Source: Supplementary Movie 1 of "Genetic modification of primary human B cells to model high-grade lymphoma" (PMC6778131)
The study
The authors set up a culture system for primary human germinal center (GC) B cells, purified from fresh pediatric tonsil tissue by negative selection, so that the cells can be genetically modified outside the body and used to study lymphoma genes. The system uses YK6 feeder cells, an immortalized line derived from tonsil follicular dendritic-like cells, engineered to display CD40 ligand and secrete IL21.

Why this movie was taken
It belongs to a set of five comparing culture conditions: GC B cells alone, YK6 feeders alone, and GC B cells on YK6, YK6-CD40lg or YK6-CD40lg-IL21 feeders. This is the condition with GC B cells alone, with no feeder cells. The movie is a single greyscale transmitted-light-type view, with no fluorescent marker or colour; no genetic modification is mentioned for it. It runs from plating to 132 h after, in 241 frames (about 33 min apart if evenly spaced; the interval is not stated). No clock is printed. Scale bar 50 µm.

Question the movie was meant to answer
How do the number, appearance and movement of GC B cells change over time when they are cultured without feeder cells?

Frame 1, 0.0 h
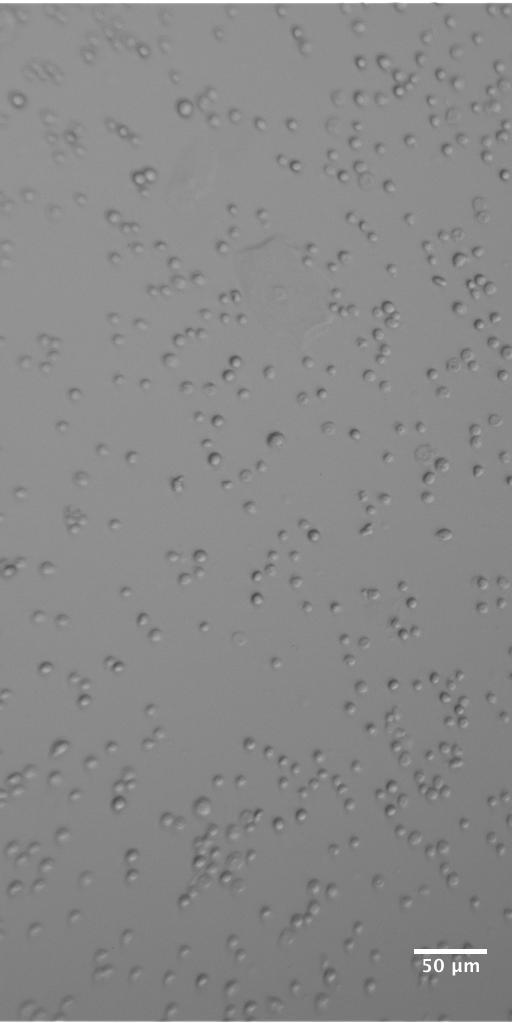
These are germinal center B cells from human tonsil, plated without feeder cells. In the tonsil, such cells cycle rapidly, mutate their antibody genes and compete for antigen held on follicular dendritic cells and for T-cell help, chiefly CD40 ligand and IL21. They are primed for apoptosis: known work shows that BCL2 is strongly repressed in them while MCL1 and BCL-XL rise (PMC6256118), so survival depends on continuous outside signals. Purification has removed those signals, and this condition replaces none of them. The movie therefore asks how long the cells last on their own, and gives the baseline for judging what the YK6 feeders, CD40 ligand and IL21 each add.

At plating, most cells are intact: round, smooth and strongly refractile, about 7–9 µm across, lying singly or in small loose groups that probably reflect settling rather than true adhesion. A few reach about 12 µm and may be larger cycling blasts. Some cells are already pale, flat in contrast and granular, as expected of dying cells with leaky membranes, so loss has probably begun during isolation. One very thin, widely spread form with a possible nucleus resembles an adherent stromal cell, perhaps carried over from the tissue, and a second, even fainter spread form lies above and left of it. Motility cannot be judged from one frame.

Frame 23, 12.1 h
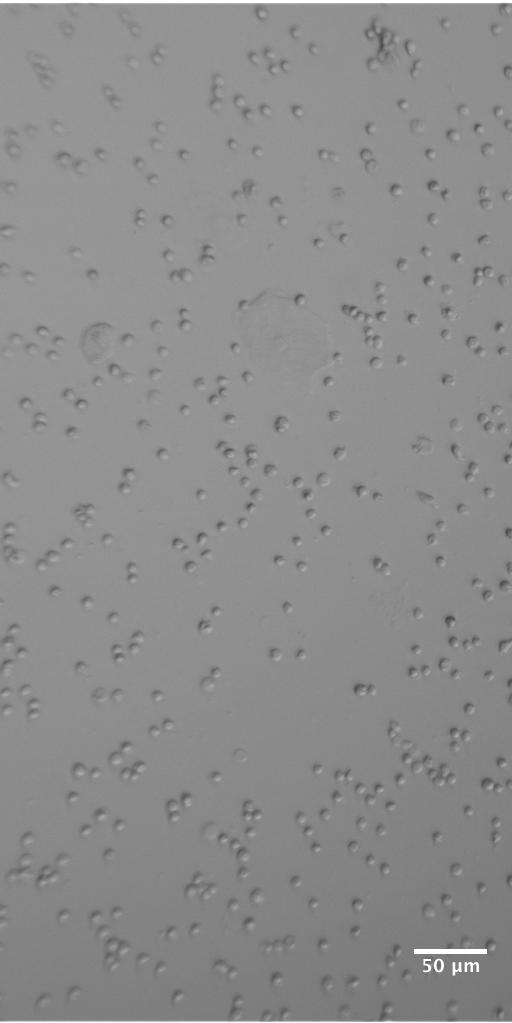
The B cells are living on survival reserves: most still look intact and about half are still crawling after 12 h, but the population is shrinking in cell size and thinning slightly. In the first 4 h roughly 60% of the bodies left their place from one half hour to the next, falling to about 45% by 9–12 h, with frequent elongated, polarised forms. Energy supply and the actin cortex were therefore working in most cells at plating and are already being lost from some. Other cells stayed put, so bulk drift cannot explain the reshuffling.

Most remaining bodies are small and compact, about 6–8 µm across, and several of the large cells seen at plating are gone or cannot be recognised. One large cell near the spread cell held its place and size for 11 h, then collapsed within half an hour into a smaller, lobed body that stayed in place. That abruptness fits apoptosis better than slow atrophy, although loss of CD40 and IL21 signals probably also cuts growth in cells that merely look smaller. I see no clear division or mass death.

The spread cell crept roughly 40 µm, which supports a live adherent stromal-like identity, and a few round cells linger at its edge. A second, 25-µm flattened cell migrated into the field from about 6.6 h, perhaps a macrophage. "No feeders" therefore does not mean pure B cells.

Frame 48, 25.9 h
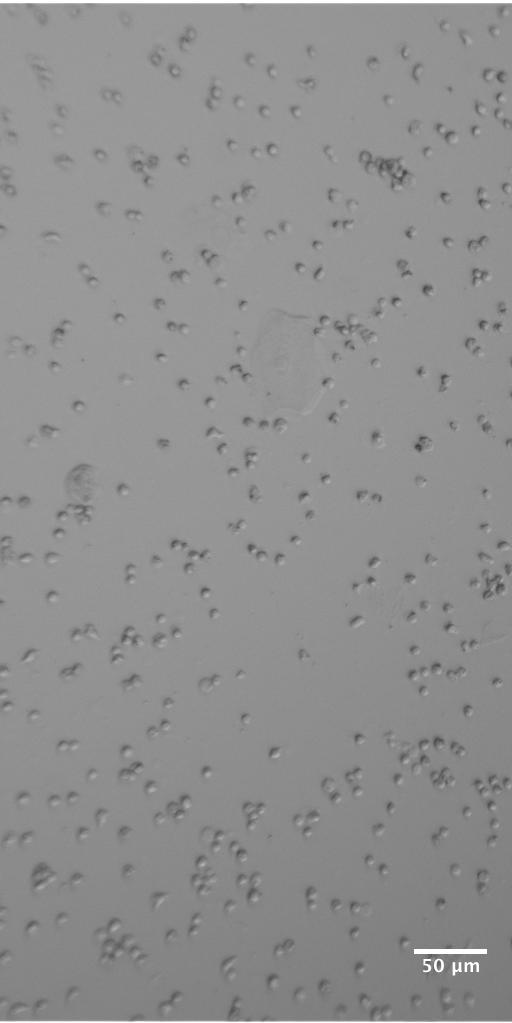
The B cells are gathering into small adherent clumps as they decline, rather than disappearing in one wave. Fewer lie singly, several new knots have formed, and their number seems only modestly lower. Many are small with uneven outlines, and the large pale cells are scarcer, consistent with continued atrophy and staggered apoptosis. Motility is fading but still common: roughly 40% of the bodies changed place each half hour early in this interval and about a third by its end. I see no clear division.

One clump of about a dozen cells travelled roughly 85 µm as a unit while its neighbours kept their places, then stalled after about 21 h. Its cells must therefore be truly attached, which revises my first note's settling explanation for at least some groups. A motile cell inside probably hauled it; LFA-1/ICAM-1 adhesion or sticky dying cells could hold it together.

The macrophage-like cell crawled about 95 µm, then stopped by about 17.5 h on reaching an existing B-cell clump. That fits scavenging, although no engulfment is visible. The spread stromal-like cell narrowed but persists, with lymphocytes clustered at its edge.

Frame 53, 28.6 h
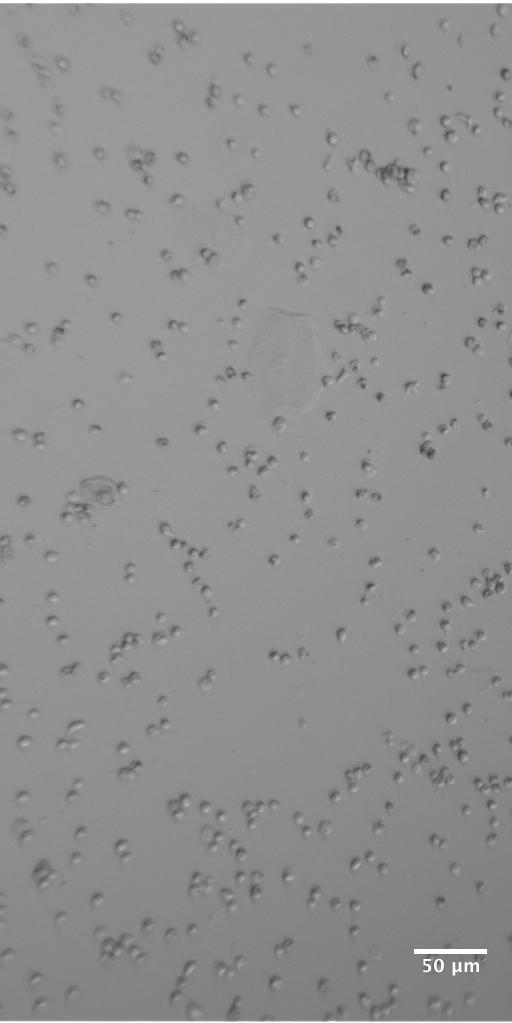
The B cells keep trading partners, so clumping here is partly an active, reversible process and not just dying cells sticking together. A pair left a stationary third cell and travelled roughly 70 µm still together, about 0.4 µm/min, a slow crawl for a lymphocyte. Another pair left the lower edge of the stromal-like cell and joined a small knot about 30 µm away. Neighbours stayed fixed throughout, so this is not drift. Travelling pairs strengthen the case for true adhesion, probably with one motile partner towing the other.

Not every grouping means attraction: the new single-file row formed around cells that were already in place, with only a few arrivals.

The macrophage-like cell is not inert: it spread and shifted about 10 µm while still touching its B-cell clump. The clump persists, so contact has not led to visible clearance. Cell number and size look little changed, with no clear division or burst of death, implying slow, staggered decline.

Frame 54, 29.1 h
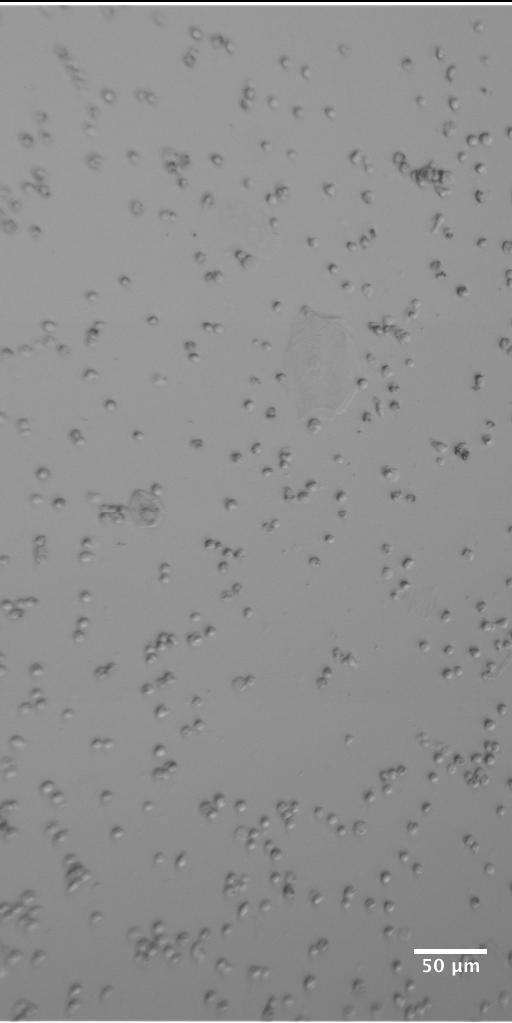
The B cells are still crawling and exchanging contacts about 29 h after losing feeder support, so at least a fraction keeps enough ATP and a working actin cortex to polarise. The whole field shifted about 25 µm together, a stage or dish displacement, so only movement relative to neighbours counts.

Above the stromal-like cell, a loose trio came apart: one cell held its place while the other two probably moved about 10 and 20 µm. An elongated lymphocyte beside the stromal-like cell appears to have crawled about 20 µm to a stationary cell, roughly 0.6 µm/min, and another small cell now sits at its upper corner. Contacts that break within half an hour support weak, reversible adhesion; many other groups stayed unchanged.

The macrophage-like cell changed from oval to rounder and shifted about 10 µm along its B-cell clump, probably by cortical contraction. The clump remains, with no visible engulfment. Cell number looks similar, and I see no clear division or wave of death.

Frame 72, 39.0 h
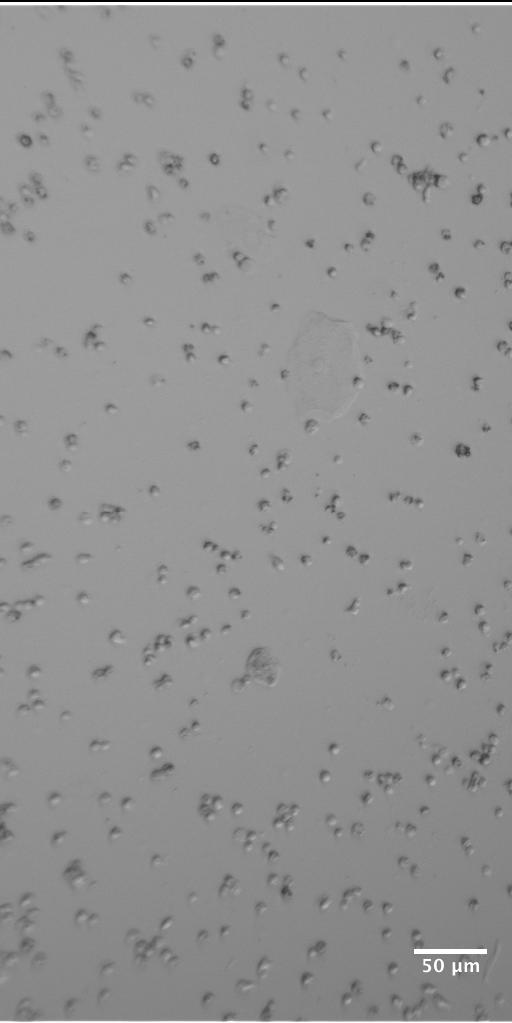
The population is separating into a motile minority and a largely immobile majority, as expected when survival signals run out cell by cell. Most singles and knots, including a row of four, barely moved in 10 h, while a few elongated lymphocytes still change position between them. Several stationary cells, such as singles near the upper edge, turned darker and more compact beside unchanged neighbours, probably from apoptotic condensation, though a focus shift could contribute. The field looks modestly sparser, with no clear division or synchronous death.

The macrophage-like cell left its B-cell clump and crawled about 135 µm: roughly 75 µm by 32.4 h, a pause, then another run that slowed after 37.4 h against another B-cell group. The clump it left is still there, and it passed other B cells without visibly removing them, so its earlier stop was a temporary pause and weakens my scavenging reading. Patrolling is likelier, although uptake of small debris cannot be excluded.

The stromal-like cell persists. Some B cells beside it dispersed, but two stayed at its edge.

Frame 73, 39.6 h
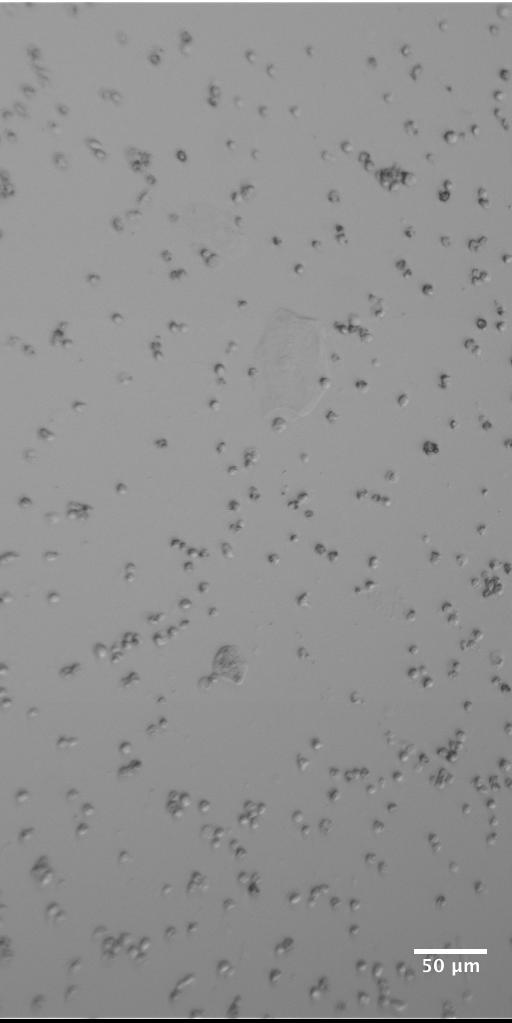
After about 40 h without feeder signals, a minority of B cells can still crawl and swap contacts, so energy supply and actin are failing cell by cell, not across the population. Relative to neighbours (the whole field shifted about 22 µm together), a cell left of the stromal-like cell crawled roughly 20 µm to touch another. On its other side, a pair separated: one member stayed while its partner probably moved about 20 µm, some 0.6 µm/min, although mix-up with another moving cell nearby is possible. That matches the speeds near 29 h, so the remaining crawlers show no obvious slowing.

A small cell above closed about 8 µm onto a pair, and an elongated cell hanging from the large upper clump drew in, probably by retracting its tail.

Most cells, including those touching the stromal-like cell, held their places. The macrophage-like cell changed outline slightly beside an intact B cell but stayed put. I see no clear division, engulfment or new death.

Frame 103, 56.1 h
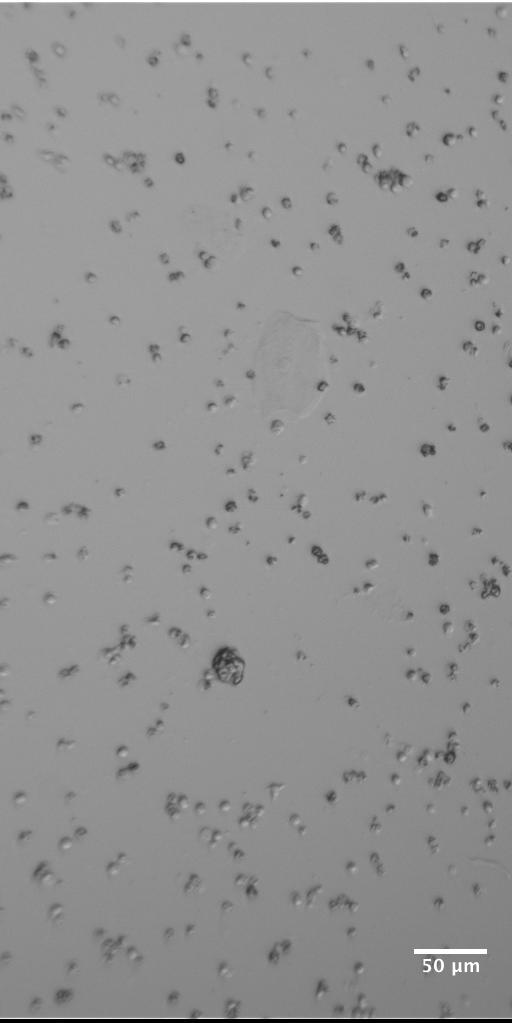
The macrophage-like cell appears to have died, so the accessory cells are failing too. It kept its flattened skirt until about 45 h, became rough by 47.9 h, and was dark, knobbly and rounded by 50.6 h. It then compacted without moving, and by 56.1 h its edge bore smooth, blister-like swellings. This order fits apoptotic blebbing as actomyosin contracts and attachment is lost, with membrane failure perhaps beginning later. A gorged phagocyte is less likely, since the cell stopped crawling and no neighbour was visibly engulfed. B cells still touch it, so any scavenging it did has probably ended.

Most B cells stayed put. Several, including a pair above the dying cell, darkened and condensed in place while others remained smooth, supporting staggered apoptosis. Occasional elongated crawlers still appear, and B cells beside the macrophage-like cell regrouped, so a motile minority survives. The field looks slightly sparser, with no clear division. The stromal-like cell persists with B cells at its edge, but evidently does not rescue the wider population.

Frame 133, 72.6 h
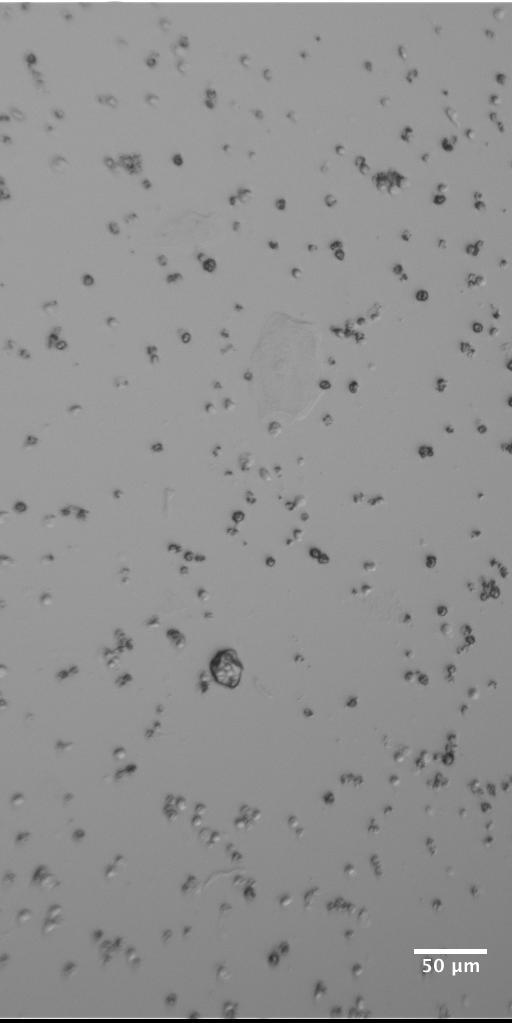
By three days, most B cells are probably dead or dying where they sit. Most knots and singles, including the large upper clump and the row beside the stromal-like cell, hardly moved in 16 h. Above and to the right of the stromal-like cell, one fixed B cell became rounder, dark-rimmed and slightly larger by 64 h, then stayed that way. Others did the same at different times, so my earlier equation of darkening with condensation was too simple: some cells probably swell as ion control and membranes fail (secondary necrosis). Cell number changes little, as corpses persist with no visible clearance.

The macrophage-like cell stays put, its knobbly surface now a smooth, sharp rim around clear, vesicle-like contents, which supports death.

A few small cells still appear briefly between fixed neighbours, so some lymphocytes keep crawling. Below and to the right of the macrophage-like cell, a very thin, flexible form about 30 µm long paused until about 59 h, then bent, turned and travelled a net distance of roughly 180 µm while the cells around it stayed put; a shorter one appeared by 71 h. Such persistent travel fits a very thin crawling cell better than drifting debris, although a fibre pulled along by a crawler cannot be excluded. The stromal-like cell persists, and I see no clear division.

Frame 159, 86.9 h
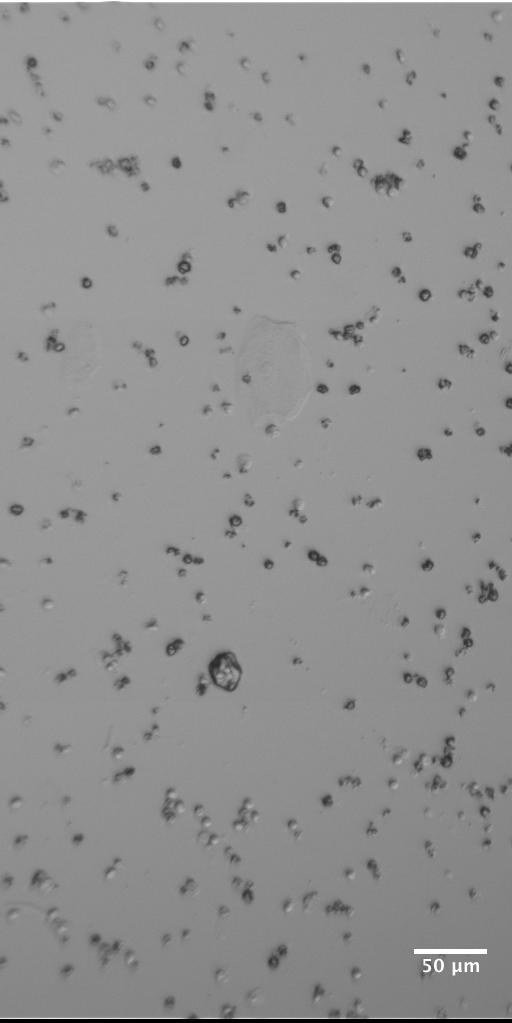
The culture is now mostly a field of fixed, dying B cells, disturbed by accessory cells and a few fast crawlers that are clearly alive. A second, extremely thin spread cell, apparently above and left of the stromal-like cell since plating, set off after about 72 h and crawled about 115 µm down past its left side by 86.9 h, roughly 0.13 µm/min. That slow pace fits a fibroblastic or stromal cell. As it moved by, a swollen, dark-rimmed B cell that had been stationary shifted about 18 µm in the same general direction between 74.8 and 77.5 h, perhaps dragged by it. Relocation therefore does not prove a B cell is alive, and my earlier view that motile lymphocytes towed whole groups needs this alternative.

A much faster carrier is also at work. To the upper right of the stromal-like cell, a long-fixed dark body and its small pale partner left their place between 82.0 and 82.5 h, and a matching pair lay about 65 µm away against a lower group, nearly 2 µm/min. No stromal-like cell was near, so a motile lymphocyte or phagocyte probably moved them. The 30-µm flexible form also kept travelling and neared the field edge by about 80 h.

The first stromal-like cell edged about 8–10 µm, passing beside or beneath a fixed B cell, and several cells below it left. The macrophage-like cell remains inert, and I see no clear division.

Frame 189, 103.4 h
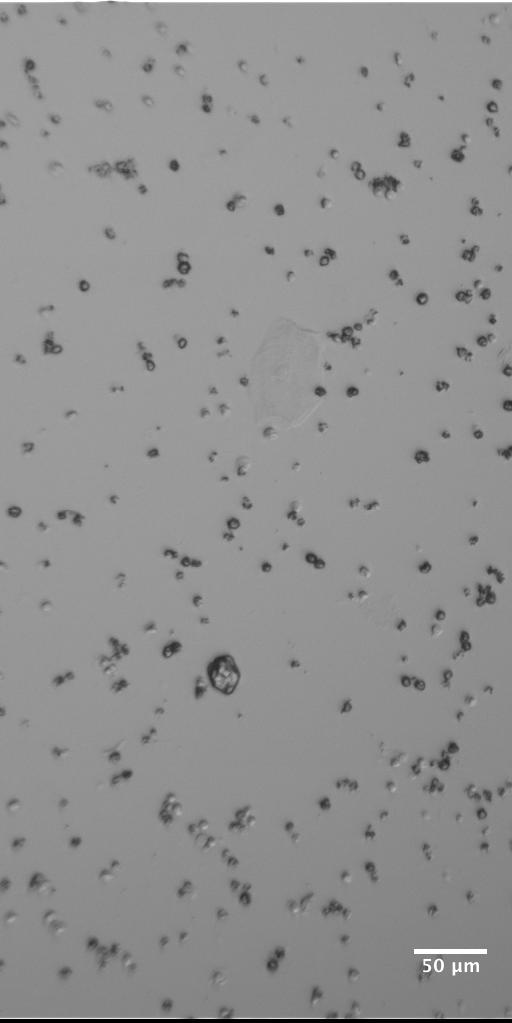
By 103 h nearly all the B cells are fixed, and most are probably dead. Singles, knots and the large upper clump kept their places and forms for 16 h, with no visible division, new wave of death or clearance. The inert macrophage-like cell did not change either.

A very few small cells still cross this field. Between 95 and 101 h, one or more pale, elongated crawlers appeared in changing places among fixed cells left of the stromal-like and macrophage-like cells, in some half hours resting against them. Below and to the right of the macrophage-like cell, a small two-lobed body moved step by step about 100 µm between 89.7 and 92.4 h, roughly 0.6 µm/min, crawling itself or being towed. So at least some lymphocyte-sized cells keep working actin four days after losing their survival signals.

Stromal-like cells add slower movement. The first shifted about 10 µm by 89.7 h, then its margin moved back and forth by a few micrometres, as expected from protrusion and retraction in a live cell. Its upper corner now meets a B-cell row, while a small B cell formerly within its opposite edge now lies just outside, unmoved, so contact with this cell type does not always drag a B cell. The second thin cell moved toward the nearest field edge by 89.7 h and then probably left.

Also by 89.7 h, one pale round B cell vanished from beside its partner, which could reflect late motility or passive detachment.

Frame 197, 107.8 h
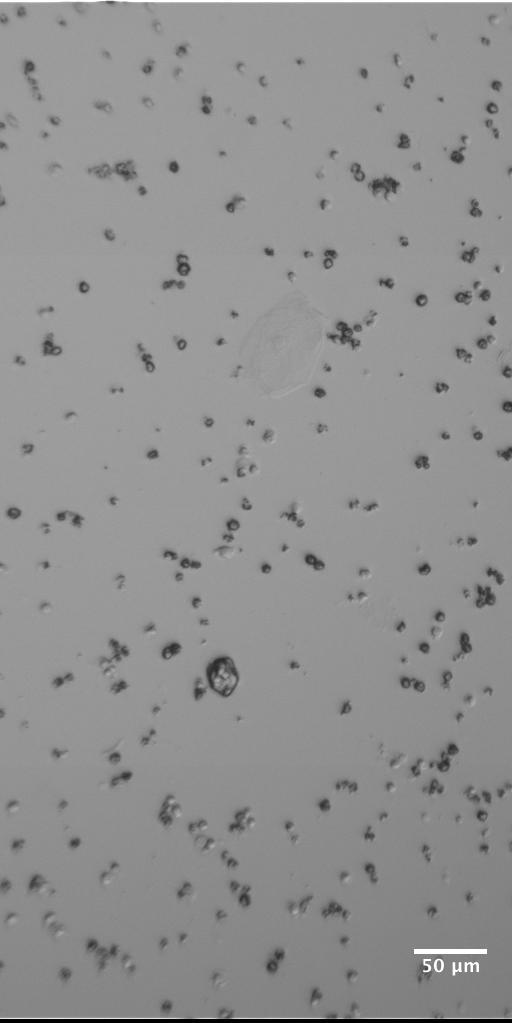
A late burst of fast movement passes through the mostly dead B-cell population: from about 104 h roughly twice as many places in the field change each half hour as just before. At 104.0 h a pale, elongated cell lay against a dark, long-stationary B cell right of the stromal-like cell. The dark body was still there at 104.5 h, about 10 µm lower by 105.0 h, and then moved 50–60 µm in each of the next three half hours, up to about 1.8 µm/min. It stopped by 106.7 h beside other fixed cells, some 170 µm from its start. So passive-looking a body was probably towed by a motile lymphocyte or phagocyte, though none is visible with it during the run and self-crawling is possible. Another dark body, long fixed above the stromal-like cell, moved about 90 µm in steps of roughly 35 and 45 µm and joined the row at that cell's upper corner by 105.0 h, then stopped.

Between 105.6 and 106.2 h the stromal-like cell detached its lower end and shifted about 20 µm upward, as when rear adhesions release. B cells at its lower and right edges stayed put, so they cling to the dish. Pale, elongated forms appeared to its left as small cells there were reshuffled, probably by a passing crawler. I see no clear division or engulfment, and the macrophage-like cell remains inert.

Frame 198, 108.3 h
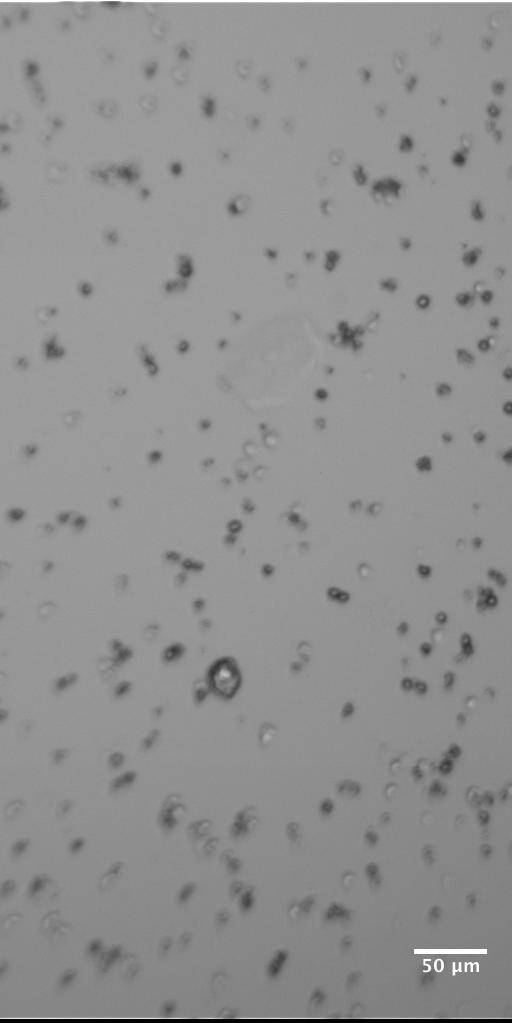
Fast-crawling cells continue to rearrange a largely immobile, probably mostly dead B-cell population. To the right of the macrophage-like cell, a compact dark pair moved about 28 µm in half an hour, roughly 0.85 µm/min, keeping its orientation while neighbours stayed put. Such coherent travel fits towing or pushing by a motile lymphocyte, though self-crawling remains possible, so it does not show that the pair is alive. It ended beside where a small pair had been, which has gone; a pale cell now sits beside a fixed cell nearer the macrophage-like cell and another lies below it, but their origins cannot be traced. The pale, elongated form above the macrophage-like cell also left, as a crawler would.

The stromal-like cell's upper margin drew back about 10–15 µm as its body moved down and left, partly undoing its earlier upward shift. One interval cannot tell back-and-forth protrusion and retraction from the start of a real relocation.

The general darkening and blurring is defocus, not a new death wave. I see no clear division or engulfment, and the macrophage-like cell remains inert.

